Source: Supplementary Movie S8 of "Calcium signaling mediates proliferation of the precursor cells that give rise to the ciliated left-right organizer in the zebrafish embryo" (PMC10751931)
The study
Dorsal forerunner cells (DFCs) are the precursors of Kupffer's vesicle, the ciliated left-right organizer of the zebrafish embryo. The authors image calcium in DFCs of living embryos during epiboly, and test drugs that may affect DFC division.

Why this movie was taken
To follow an individual DFC over time alongside its calcium signal. The embryo is Tg(act2b:GCaMP6f); Tg(sox17:EGFP-caax), with no drug treatment mentioned. GCaMP6f is in all cells and brightens when calcium rises; EGFP-caax outlines DFC membranes. Both appear in one cyan hot colour table (black/blue low, cyan to white high; intensity bar at top right). Single panel, one focal plane within the DFC cluster, spinning disk confocal, ×40 objective. The arrow marks the tracked DFC; asterisks are the authors' annotations. Clock in minutes:seconds, 00:00 to 20:00; 41 frames, so about 30 s apart if evenly spaced. Scale bar 20 µm. The exact epiboly stage and orientation are not stated for this movie.

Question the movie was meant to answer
Over 20 min, what happens to the calcium signal, shape, position and behaviour of the arrowed DFC?

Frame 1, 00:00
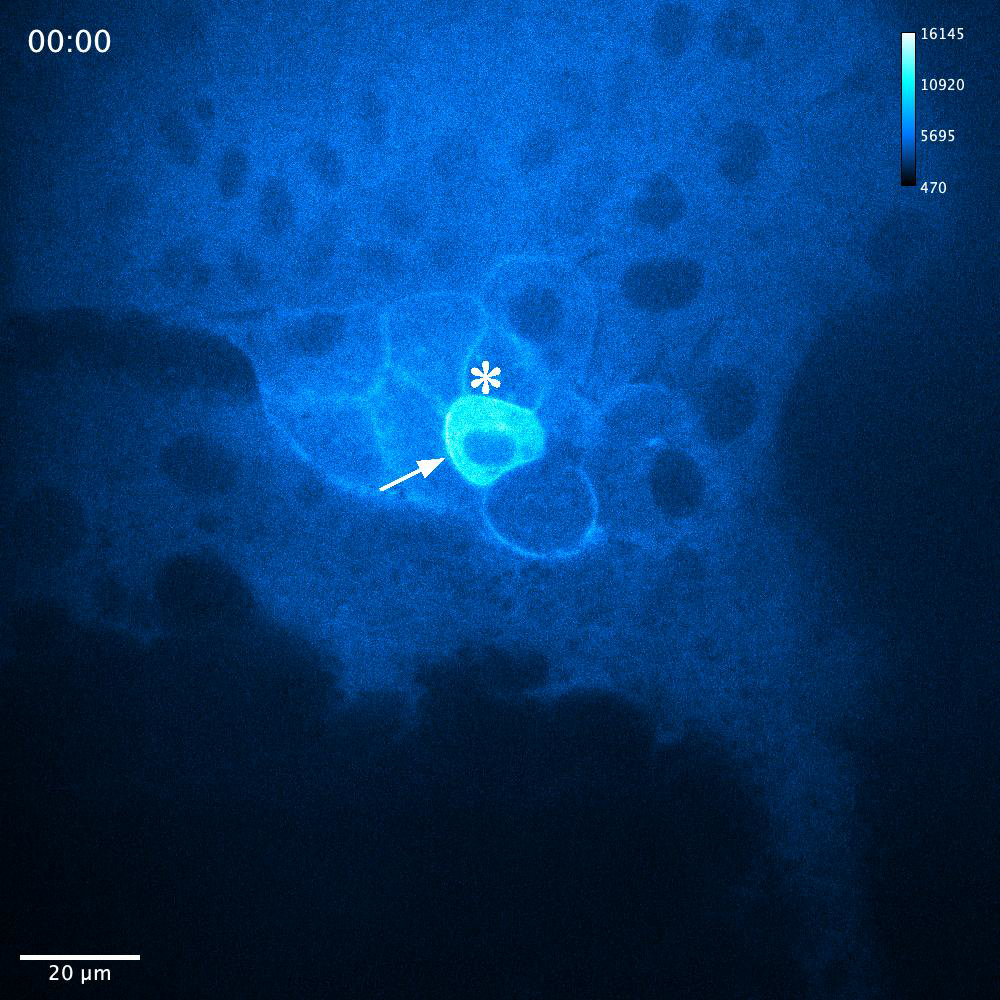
Dorsal forerunner cells (DFCs) are a small group that, in zebrafish epiboly generally, travels vegetalward at the dorsal margin, between the enveloping layer and the yolk, ahead of the involuting deep cells. They later form Kupffer's vesicle, whose cilia drive the flow that sets left-right asymmetry. As they migrate, they also proliferate, adhere and rearrange, and cytosolic calcium could influence any of these through kinases, actomyosin and adhesion. The movie tests how one cell's calcium relates to its shape, position and possible division.

At the start, the arrowed DFC holds much higher cytosolic calcium than its neighbours: GCaMP6f fills its cytoplasm brightly, while adjoining DFCs show mainly EGFP-caax outlines around dim interiors. Strong reporter expression could contribute, so a later fall in signal would be the better evidence for a calcium transient. The elevation stops at this cell's borders, so it is not shared across the cluster. Its nucleus is still a distinct, dimmer compartment, arguing that the cell is in interphase or has not yet broken down its envelope. The cell is compact, about 16 µm wide, and fitted against its neighbours. One adjoining DFC is strikingly round with no clear nucleus, possibly mitotic, though the focal plane could simply miss its nucleus.

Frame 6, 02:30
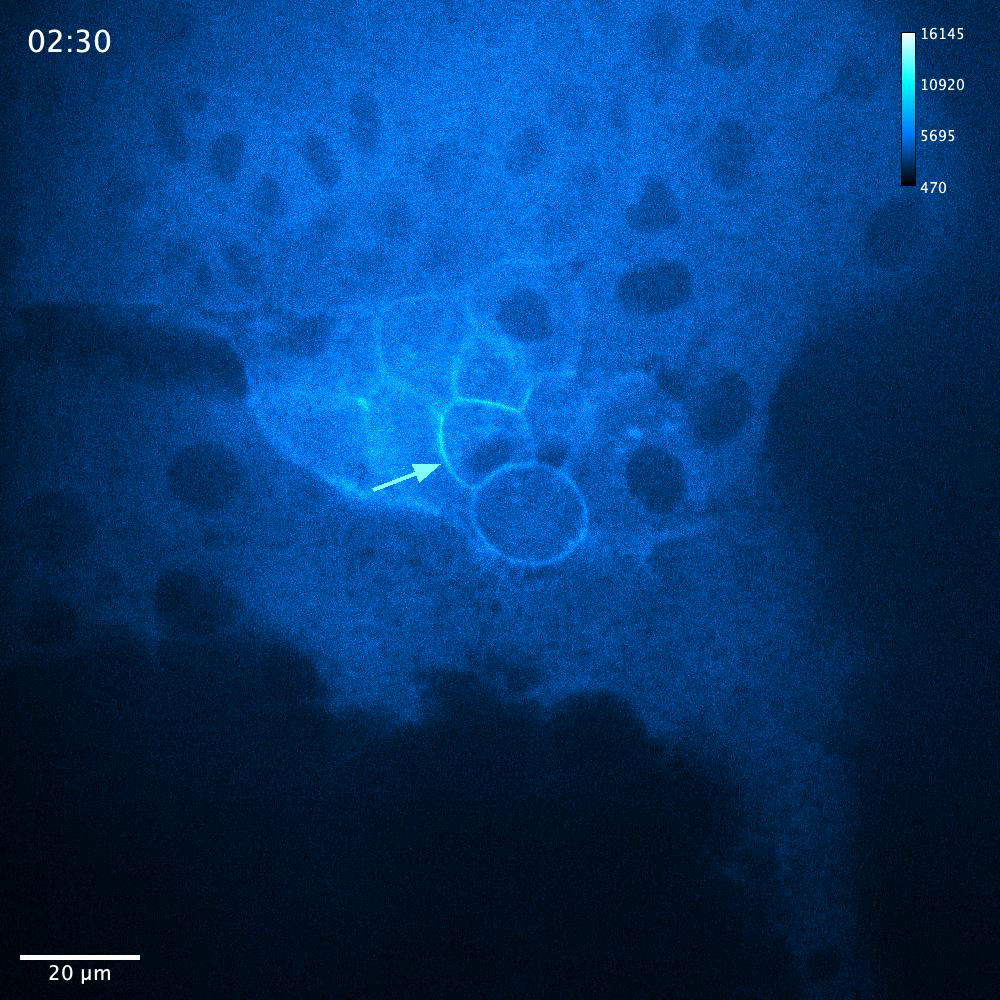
The arrowed DFC has ended a calcium transient: its cytoplasmic GCaMP6f signal, about twofold higher at the start, is already near that of its neighbours at 00:30 and stays low through 02:30. Strong reporter expression cannot explain so fast a fall, so the opening brightness was mainly calcium. Pumps into the ER and across the plasma membrane probably cleared it, but the onset was missed and 30 s sampling hides the true decay rate. The adjoining DFCs did not light up in turn, so no wave is seen passing through the cluster.

The cell keeps a nucleus and its contacts, with no division or large displacement; EGFP-caax still marks its borders. The adjoining round DFC stays round and now has a more complete circular outline, consistent with mitotic rounding, but it shows no furrow. Beside its yolk-facing edge, a local signal rises at 01:00, weakens by 01:30 and is gone by 02:00. This is probably a separate calcium event in the yolk cytoplasm, an overlying enveloping cell or an out-of-plane protrusion. A much fainter rise, about 15%, appears at 01:00 only in tissue well outside the cluster, so calcium activity is not confined to DFCs.

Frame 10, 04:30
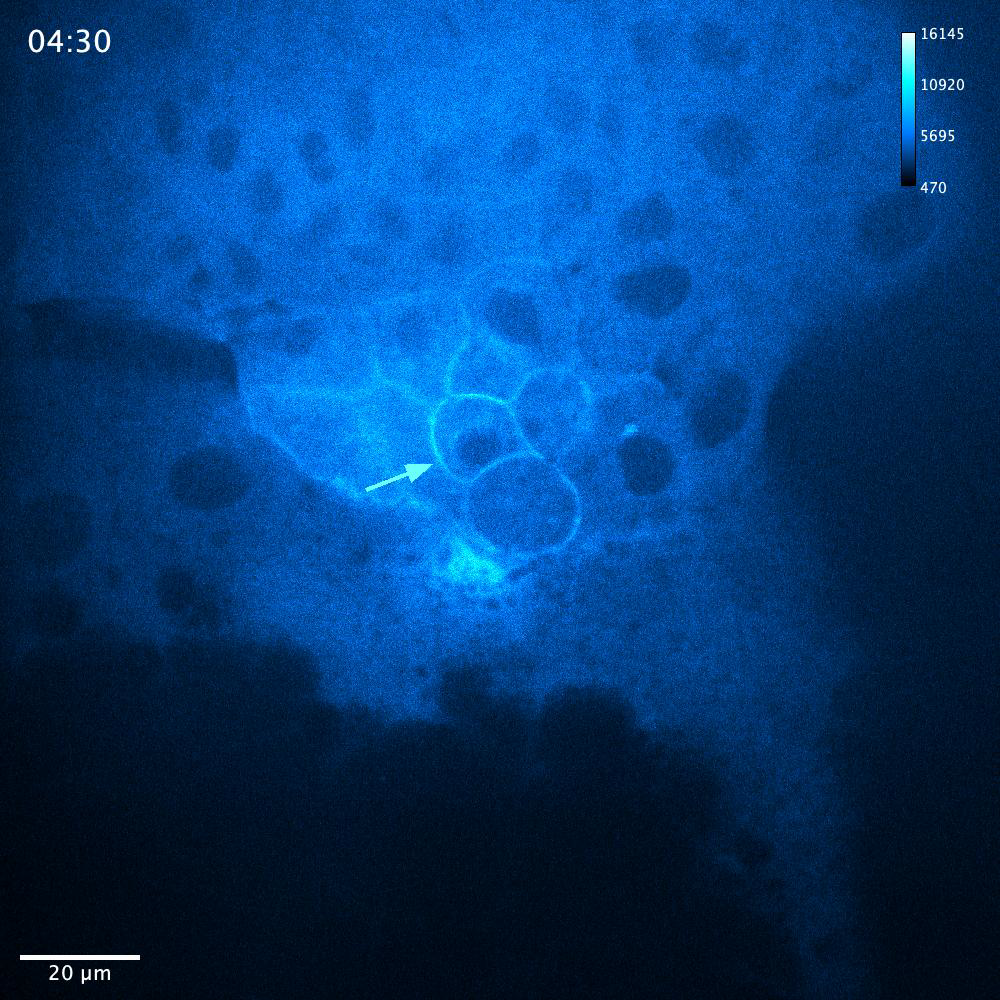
The arrowed DFC stays calcium-quiet while the cluster packs more tightly around it. Its cytoplasmic GCaMP6f signal remains near that of its neighbours, so the opening transient has not repeated in the frames sampled. Its dim nucleus, flattened toward the round neighbour at 02:30, looks rounder by 04:30. That could be a shape change or a slightly different section, but a clear nucleus still argues against mitosis.

A small dark gap between this cell, the round DFC and a third neighbour closes between 03:30 and 04:30, while the third cell gains a clear EGFP-caax outline about 13 µm across. Probably that cell expanded or moved into the plane, and adhesion and cortical tension drew the borders together. The round DFC keeps a nearly circular outline about 18 µm across and still bulges into the arrowed cell, so the closer packing has not deformed it, as expected if its cortex is the stiffer of the two; it shows neither nucleus nor furrow.

At 04:30 a strong calcium signal appears beside the round DFC's yolk-facing edge, absent at 04:00. Its return close to the earlier site suggests a recurrent local source. Its diffuse, dark-speckled edge favours yolk cytoplasm, though a DFC protrusion remains possible.

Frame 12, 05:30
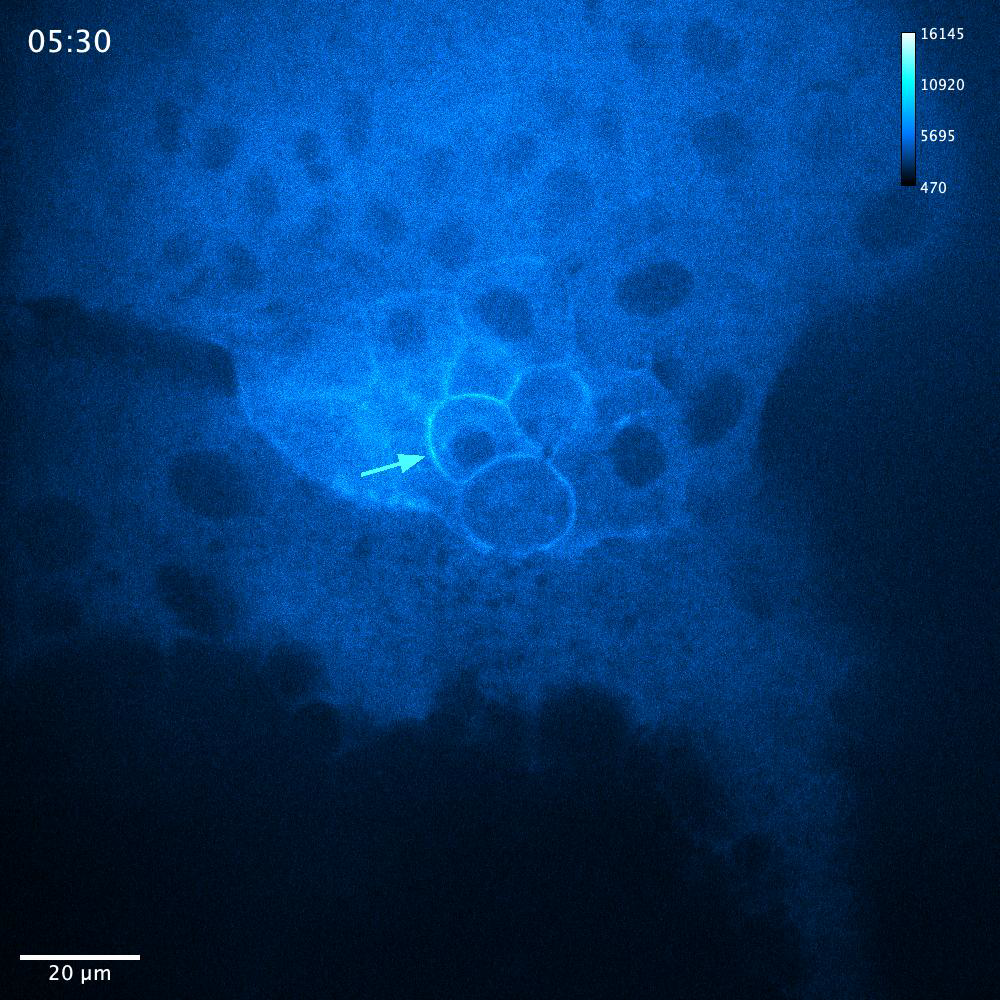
The arrowed DFC fires a second calcium transient: its cytoplasm brightens throughout at 05:00, where the authors' asterisk appears, and is back near the level of its neighbours by 05:30. The cell is therefore repeatedly excitable, with about 5 min between observed events, though brief spikes between frames could be missed. The rise fills the cytoplasm, stops at the EGFP-caax borders and spares adjoining DFCs, so it is probably a cell-autonomous release from ER stores, perhaps with calcium entry, rather than a spreading wave. The nucleus remains distinct, and neither rounding nor a furrow follows, so this pulse does not coincide with visible division.

The signal beside the yolk-facing edge is gone by 05:00. It came before this transient but after the first, so the order gives no support for one triggering the other.

A tiny dark gap reopens where the arrowed, round and third cells meet, suggesting that their tight packing is dynamic. The round DFC stays undivided.

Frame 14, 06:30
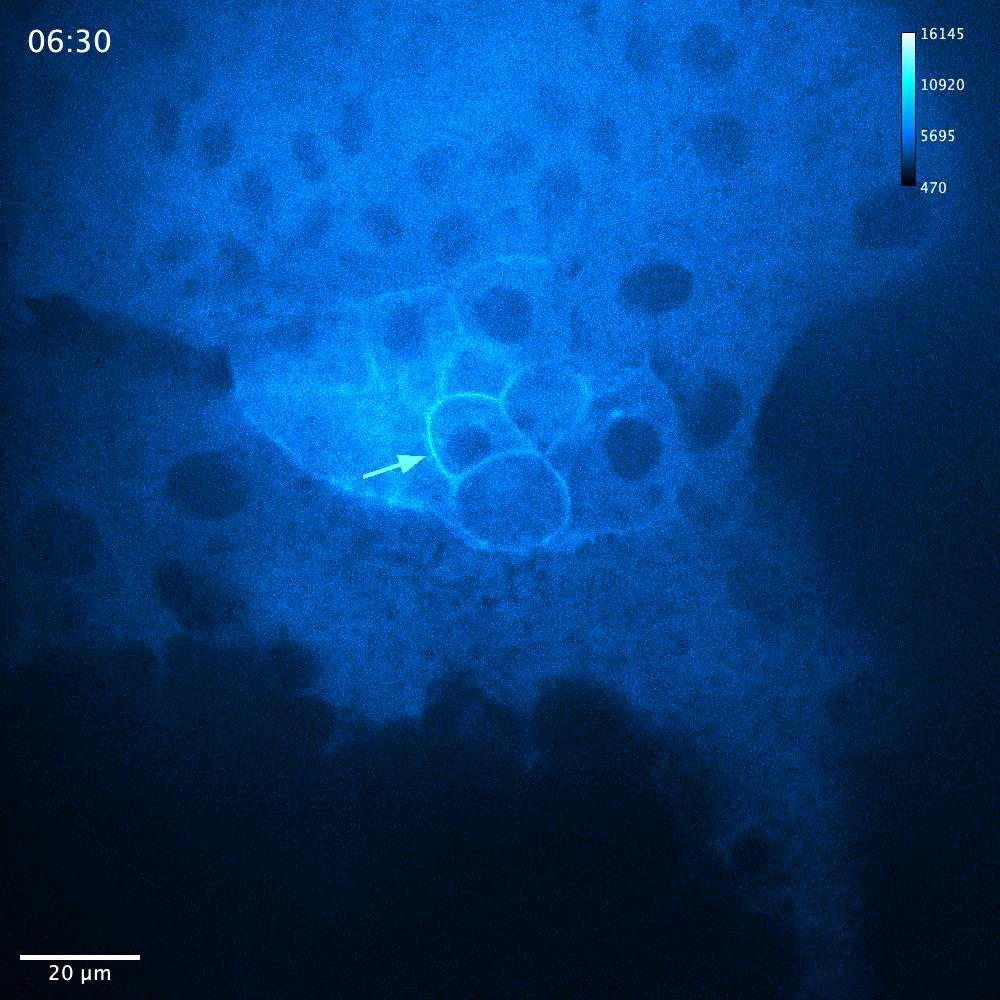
The arrowed DFC has returned to a calcium-quiet state after its second transient: its cytoplasmic GCaMP6f signal stays near that of its neighbours at 06:00 and 06:30, so the 05:00 rise was an isolated pulse rather than the start of a sustained elevation. Adjoining DFCs also stay quiet, and the source beside the yolk-facing edge does not return.

The cell keeps its place and its contacts. Its nucleus holds the same size, shape and exclusion of GCaMP6f as at 05:30, about 6 µm across and only slightly oval, so the nuclear envelope is intact and the cell remains in interphase after the pulse. The small gap where the three cells meet narrows again, consistent with junctions that keep adjusting. The round DFC still shows no furrow, so its suspected mitosis remains unproven.

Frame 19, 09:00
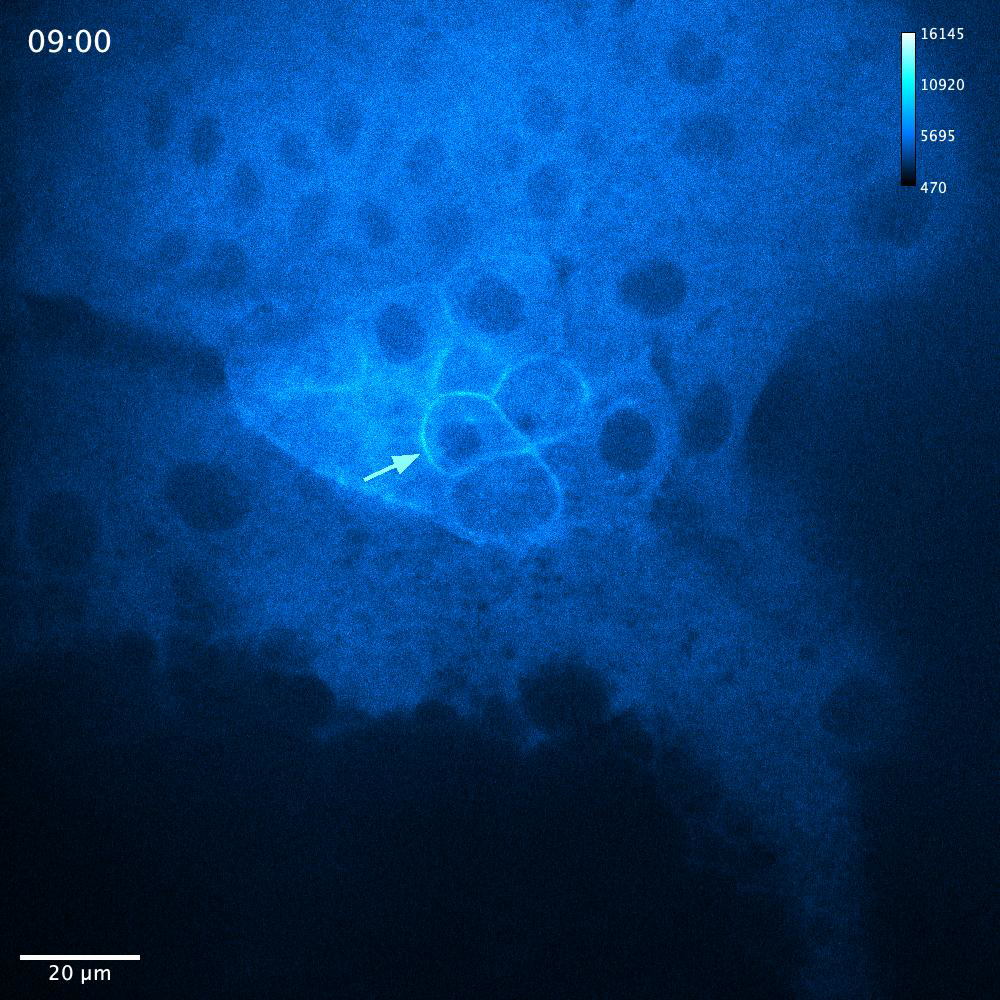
The arrowed DFC fires a third calcium transient: GCaMP6f brightens throughout its cytoplasm at 08:30, marked by the authors' asterisk, and is near baseline again by 09:00. The sampled rises have been successively smaller, roughly 2-fold, 1.4-fold and 1.2-fold, which could reflect incomplete store refilling, though 30 s sampling may have missed the peaks. With observed pulses at about 00:00, 05:00 and 08:30, the cell spikes repeatedly but not at a fixed interval, probably through cycles of store release and refilling. Adjoining DFCs again stay quiet.

The nucleus becomes nearly circular by 08:00 and survives the pulse, so its envelope is intact. Small bright puncta, probably EGFP-caax on internal membrane, become visible beside it at 08:00. The cell now tapers toward the three-cell junction, and its border with the round DFC straightens as that neighbour bulges into it less. Shifting cortical tension or a changed section could explain this; neither cell divides.

The yolk-facing source flares faintly at 07:30 and is gone by 08:00. It has now preceded two of the three pulses, by unequal delays, which is too little to show a causal link.

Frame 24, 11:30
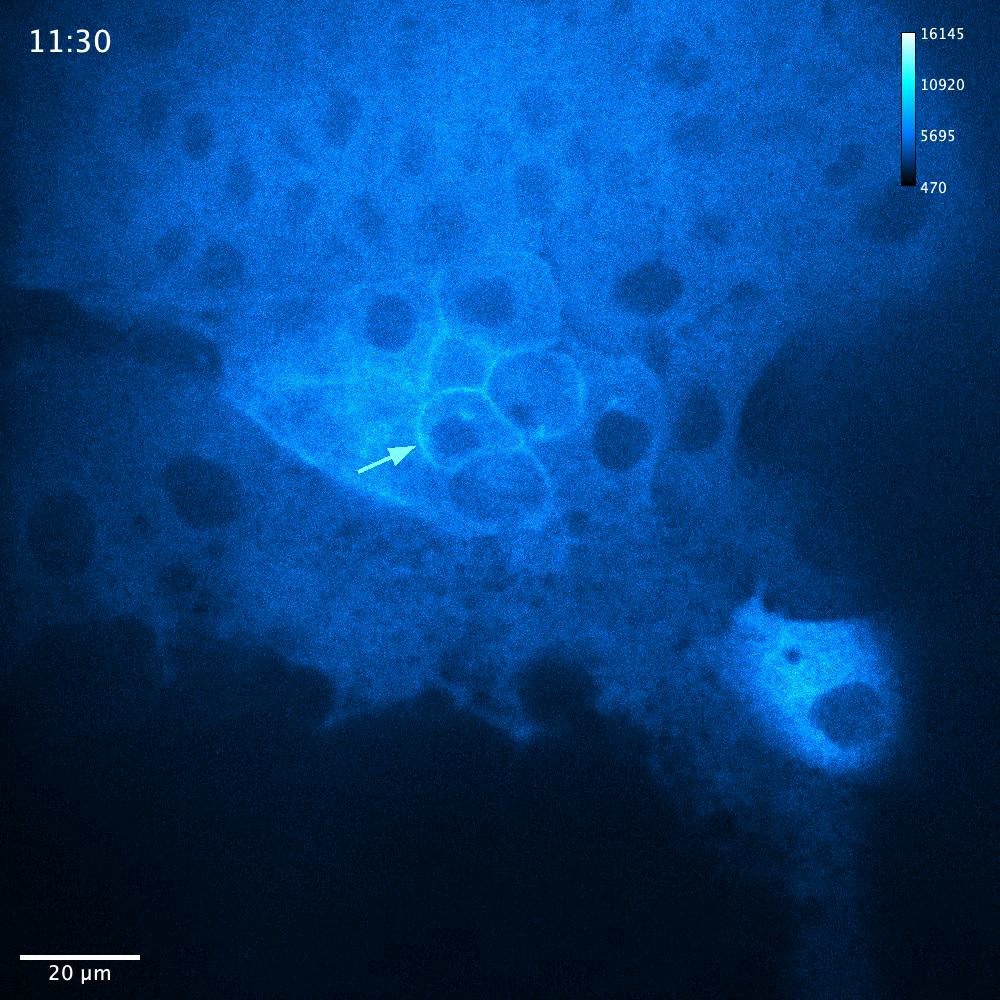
The arrowed DFC stays calcium-quiet between 09:30 and 11:30, holding its nucleus and most contacts without dividing. The small bright puncta beside its nucleus, already visible at 08:00, are brighter by 10:30. They are too confined for a cytoplasmic calcium pulse and are probably EGFP-caax on Golgi or endosomal membrane.

The new event lies outside the cluster: a cell about 28 µm across fires a strong calcium transient at 11:30, roughly 2.5-fold. Its nucleus was already visible as a dim disc at 09:00, so the cell did not move in; its GCaMP6f rose within 30 s. The faint rise at 01:00 lay at nearly the same place, so the cell may have fired before. The signal stops at its edges and largely spares the nucleus, which suggests a flat enveloping-layer cell rather than yolk syncytium, where calcium could spread. DFCs show no response. Calcium transients are also known in superficial blastomeres of the zebrafish blastula (PMC3467228).

A weaker, diffuse rise at 11:00 covers a cell-sized or larger territory on the other flank of the round DFC, about 30 µm from the earlier flares, and ends by 11:30; it is a different source, probably another enveloping cell. By 11:30 a rounded protrusion also bulges from beside the round DFC's yolk-facing edge. That DFC's profile narrows without a furrow, so it may be leaving the plane.

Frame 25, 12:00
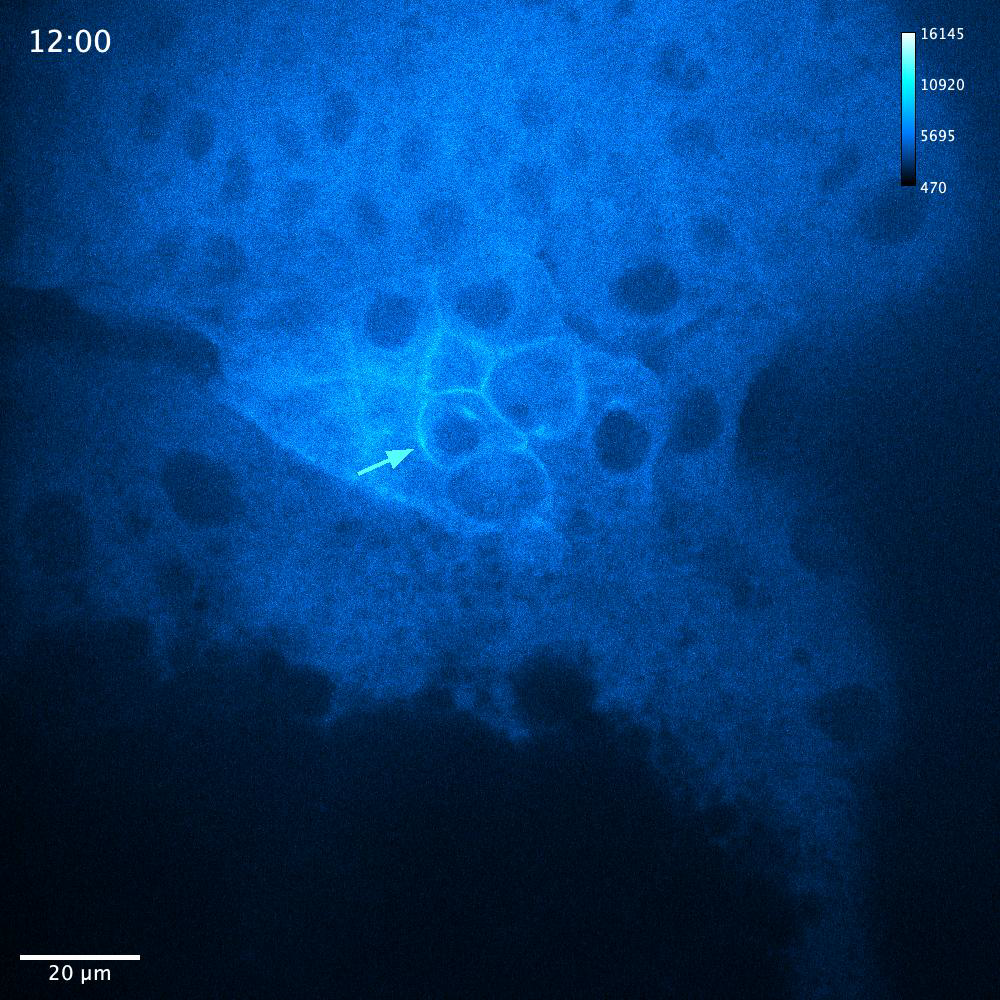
The enveloping-layer-like cell outside the cluster has ended its calcium transient within one sampling interval. Its GCaMP6f signal, high throughout the cytoplasm at 11:30, is back near the surrounding level at 12:00, leaving its nucleus and a small vesicle-like inclusion as faint dark discs. Because these stay in place, the cell did not leave the plane; it cleared its calcium, probably through ER and plasma-membrane pumps. Nothing beside it has lit up, so this looks like another isolated pulse rather than a wave, although a fast, brief spread between frames would be missed.

The cluster's yolk-facing side is changing shape instead. A rounded lobe about 9 µm across now stands out against the yolk cytoplasm next to the round DFC, with a signal like that of the DFCs. It is probably a bleb pushed out where cortex and membrane have separated, though another cell grazing the plane is possible. DFCs are known to form bleb-like protrusions during gastrulation (PMC4958335).

The arrowed DFC remains calcium-quiet, 3.5 min after its last observed pulse. Its nucleus is distinct, and a short bright streak lies where the puncta were; its persistence while the cytoplasm is quiet supports EGFP-caax on Golgi or endosomes. No DFC forms a furrow.

